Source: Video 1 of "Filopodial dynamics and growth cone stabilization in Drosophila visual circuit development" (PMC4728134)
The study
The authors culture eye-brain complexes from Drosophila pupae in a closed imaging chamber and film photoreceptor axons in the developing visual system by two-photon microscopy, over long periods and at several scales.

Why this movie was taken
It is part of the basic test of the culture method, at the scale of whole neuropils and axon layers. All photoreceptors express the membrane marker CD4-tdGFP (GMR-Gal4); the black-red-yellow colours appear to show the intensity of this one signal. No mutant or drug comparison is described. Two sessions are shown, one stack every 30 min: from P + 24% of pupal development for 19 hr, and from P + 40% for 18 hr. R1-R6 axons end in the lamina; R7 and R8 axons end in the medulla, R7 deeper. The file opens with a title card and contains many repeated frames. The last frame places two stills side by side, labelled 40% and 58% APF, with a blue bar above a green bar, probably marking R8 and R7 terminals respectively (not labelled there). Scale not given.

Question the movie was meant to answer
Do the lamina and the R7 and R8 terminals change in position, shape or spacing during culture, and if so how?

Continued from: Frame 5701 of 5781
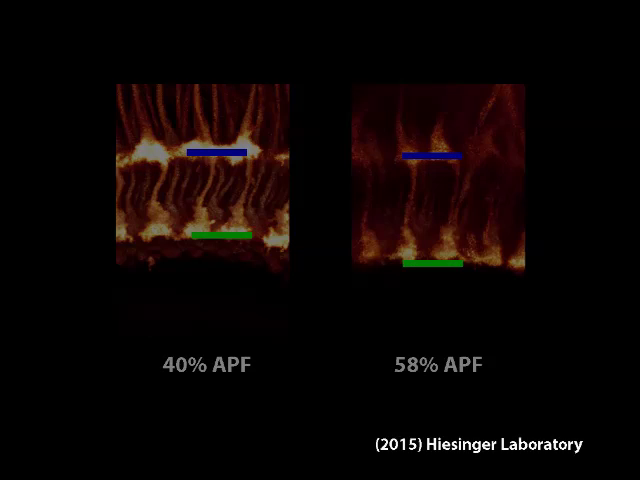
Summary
Each ommatidium sends R1-R6 to the lamina and R7/R8 through the chiasm to one medulla column. In the P + 24% culture, R8 and R7 already formed two rows, about 7.3 µm apart from R8 to the R7 tips. The gap reached 8.4 µm by 3.5 hr, 12 µm by 9.5 hr and 14.5 µm by 19 hr, while shafts lengthened within their columns. The lamina bent and turned only partway toward the medulla, its marked angle closing from about 55° to 18°.

In the P + 40% preparation, a different animal, the lamina plexus deepened from about 10 µm to 15-20 µm by 7.5 hr and roughly 30 µm by 18 hr, forming tall columns as R1-R6 terminals elongated. The R8-R7 gap grew from about 15.4 to 20.4 µm by 12.5 hr, then held at 20-21 µm, while R7 column spacing stayed near 7.5-8 µm and the continuous R8 band broke into separate swellings.

The terminals therefore keep their map position while neuropil depth increases. Growth of unlabelled lamina and medulla neuron processes probably stretches the axons, but those cells were never seen.

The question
Yes, all three properties change, though the movie answers how only partly. R8-R7 separation doubles in the first culture (frames 3697-4717) and grows about 1.3-fold in the second (4921-5701), without clear widening between R7 columns there. R7 swellings become compact and tapered. The lamina plexus turns incompletely (733-2173), then, in the older preparation, deepens three- to fourfold (2713-3229), probably somewhat overstated because the signal brightens and saturates. Medulla order persists to 18 hr (3313). Absolute distances vary with view and drift: the tilted view at frame 2497 shortens the starting gap to 10-14 µm. Without age-matched uncultured brains, the movie shows continued development, not a fully normal rate. It does not itself separate passive stretching from active terminal extension; a sparse-label movie of the same study reports that R7 growth cones do not actively extend, whereas R8 sends a filopodium inward.

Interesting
1. In the younger culture, R8 approaches the overlying tract (about 14 to 8-9 µm from its outer surface) while R7 stays 21-25 µm deep. Expansion may displace R8 outward more than R7 moves inward. Moderately sure, because drift, tract thinning and an abrupt shift at 14-15 hr confound the reference. Label medulla neurons and glia as depth landmarks, then block growth of medulla neurons.

2. Medulla layering proceeds while lamina rotation lags. Layering may depend on local growth, and rotation on whole-head forces. Fairly sure of the lag against the older preparation, unsure of the cause. Compare matched planes in intact pupae, and culture brains with more head tissue attached.

3. In the older culture, fragments appear at one lamina edge by about 4.5 hr, cluster by 7.5 hr and remain at 18 hr (frame 3313), beside intact columns. These could be axons of edge ommatidia, which normally die in mid-pupal life, or culture damage. Low confidence. Stain for activated caspase, express p35 in the eye, and check uncultured brains.

